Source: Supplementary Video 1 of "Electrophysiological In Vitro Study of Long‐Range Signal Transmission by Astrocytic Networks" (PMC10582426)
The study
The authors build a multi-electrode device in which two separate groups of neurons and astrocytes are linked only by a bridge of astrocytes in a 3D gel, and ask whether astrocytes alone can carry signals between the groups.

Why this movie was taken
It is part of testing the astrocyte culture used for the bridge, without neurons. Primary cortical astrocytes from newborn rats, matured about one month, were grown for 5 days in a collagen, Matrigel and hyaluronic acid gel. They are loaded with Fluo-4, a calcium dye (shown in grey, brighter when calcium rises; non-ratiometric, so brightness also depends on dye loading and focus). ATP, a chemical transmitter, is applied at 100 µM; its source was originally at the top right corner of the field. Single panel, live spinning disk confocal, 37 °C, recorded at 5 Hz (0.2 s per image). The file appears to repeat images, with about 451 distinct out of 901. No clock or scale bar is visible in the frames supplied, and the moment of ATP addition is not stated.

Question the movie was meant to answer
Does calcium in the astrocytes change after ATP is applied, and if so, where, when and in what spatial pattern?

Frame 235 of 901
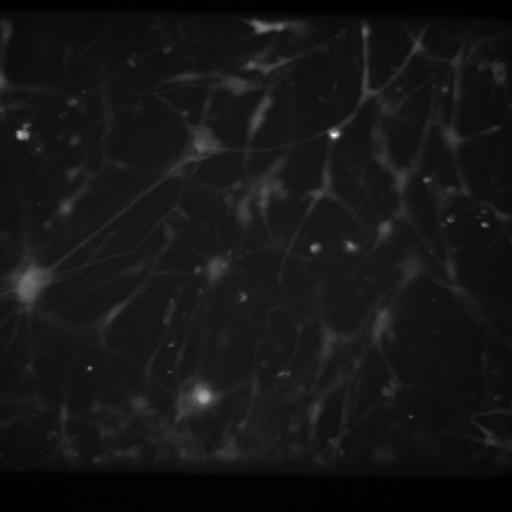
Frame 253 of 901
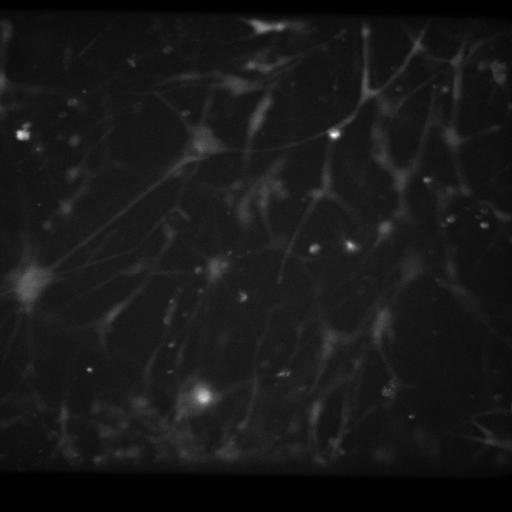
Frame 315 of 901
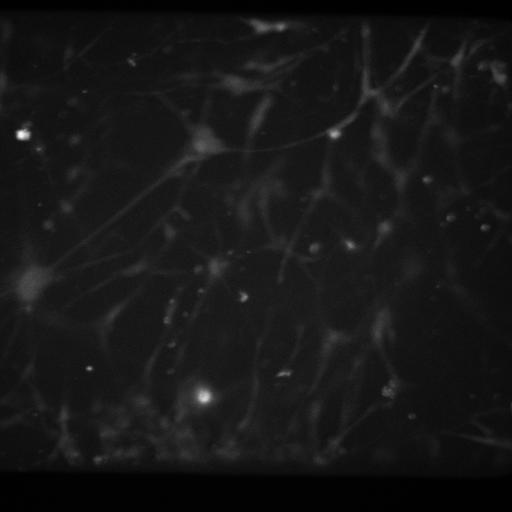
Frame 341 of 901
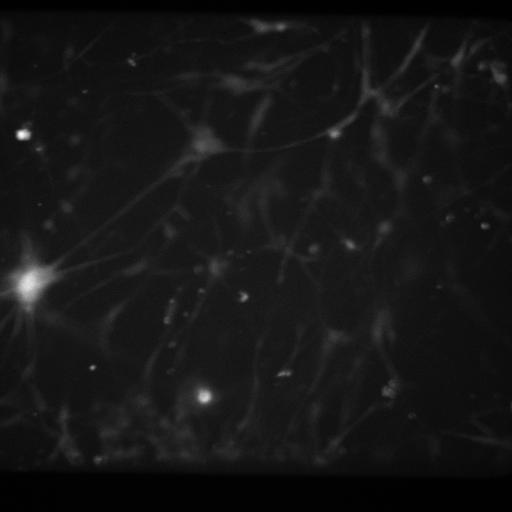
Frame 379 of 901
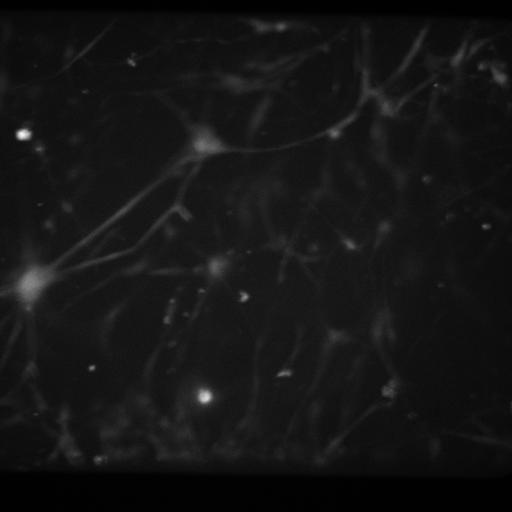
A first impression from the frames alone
One process segment flashes almost periodically, about every 12-15 s, to the end of the movie. Seen: the notes place flashes of this segment near 25, 40, 52, 64, 77 and 90 s (about 0.1 s per file frame, if images are duplicated). That gives intervals of about 15, 12, 12, 13 and 13 s. Frames 643, 772-798 and 901 on the sheets show it raised. The rhythm continues across the optical step at about frame 471 and whether or not the soma fires. One episode is irregular: at 77-80 s the rise is prolonged and has an extra flash. Established: store refilling and IP3-receptor recovery can set a refractory period. Inference: after the ATP wave this segment may be a local calcium pacemaker with its own clock, rather than a site that flashes at random. The notes counted the flashes but did not point out the near-regular spacing. The sample is small and the clock is uncertain.

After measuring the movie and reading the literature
Repeating calcium flashes start in shifting places
After ATP, one branch of an astrocyte culture lights up at fairly even intervals of roughly 25 seconds, but in only 2 of 7 flashes did the named segment light up before its neighbouring stretch, so it is probably not a clock of its own.

What could not be tested comes first. There is one process, five intervals, no recording without ATP and no drug. The other movie cannot serve as a repeat. Cause is therefore open.

The flashes are real. The thick segment brightens at file frames 247, 397, 521, 643, 783-801 and 901. They appear as fronts moving along the process, with no matching image shift. The time scale is probably wrong by two: traces of four cell bodies match the paper's Figure 4A at 0.38 s per kept image (hand-digitised), so the spacing is about 24-30 s, not 12-15 s.

The evenness is weaker than it looked. The coefficient of variation is 0.10 with the frame 783-801 doublet merged, but 0.44 if it is split. A random process with 20 s recovery is as even 15% of the time; with 10 s, 0.25%. The neighbouring thin stretch is at least as even, 0.086 merged, so the rhythm does not belong to the thick segment alone.

The pacemaker reading fails on the order of events. The thick segment leads its thin neighbour in 2 of 7 flashes and follows in 5 of 7. Of those five, two come down from the soma and three appear first in the thin stretch beside the spot (kymographs). The two that start in the thick segment do count for the first reader, and a pacemaker in the thin stretch is a live rival. Some leads are only one or two images. The rhythm is thus not independent of the soma: two flashes were delivered by it. One of three late soma firings, at 70.4 s, died in the far-thin stretch.

I favour an excitable cable in which waves start at changing places and recovery sets the minimum spacing. The moving start is seen; the recovery is inferred. The failed wave is one event and could be ordinary decay, and the doublet, about 5 s apart, shows that recovery is not absolute.

This is close to what is known. Cultured astrocytes have been described as random wave nucleation with about 20 s recovery, regular when intervals approach it (PMC2917103). What remains new is two-way traffic in one process after ATP. The source paper plots 10 s of four cell bodies and mentions several directions of spread, but not this; its supplement, read in full, adds only legends. Kymographs of many processes in longer films, with apyrase and store block, would decide it.

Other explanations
Pacemaker in the thick segment: about 7%. For: it leads in 2 of 7 (24.6, 52); CV 0.10 with doublet merged. Against: it follows in 5 of 7.
Pacemaker in the near-thin stretch beside the spot: about 13%. For: first in 3 of 7, and CV 0.086 merged. Against: 2 of 7 start in thick, 2 of 7 come from the soma, and the doublet breaks the rhythm.
Several weak sites in one cable that recover together: about 15%, not separable from the best explanation with 5 intervals.
Random seeding with recovery of 10 s or less: about 3%, P 0.0025 merged, but not excluded if the doublet is split.
Trigger from a neighbour by ATP or gap junction at the branch point: not excluded for 52 s, where the junction rises from about 50 s.
Focus, illumination, movement: about 1%.

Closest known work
PMC2917103 (opened by keyword): nearest. Spontaneous spiking in cultured astrocytes as random wave nucleation plus recovery (about 20 s offset), regular when intervals approach recovery. Same: spacing a little above 20 s. Differs: whole cells, no ATP, no direction along a process.
PMC3706728 (opened by keyword): nucleation model with refractory period; model only.
PMC11089000 (opened by keyword): conditional process-to-soma propagation dependent on prior calcium; in vivo, one net direction.
PMC11649242 (opened by keyword): local events spread above a spatial threshold; in vivo.
PMC8037646 (opened by keyword): irregular oscillations after a calcium wave in vivo.
PMC7957061, PMC5640625: abstracts only.
Left as new: two-way runs with a changing start site in one 3D-gel process after ATP, n=1 process.

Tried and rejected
Regularity tests depend on grouping and refractory time. The tile-wise search for other rhythmic sites was dominated by noise and shared steps and gave no comparison. A single-line speed fit failed for 64 s, which spreads both ways (r 0.66). The split-doublet refractory test for near thin crashed; only the merged values are used. Even frames are not available.

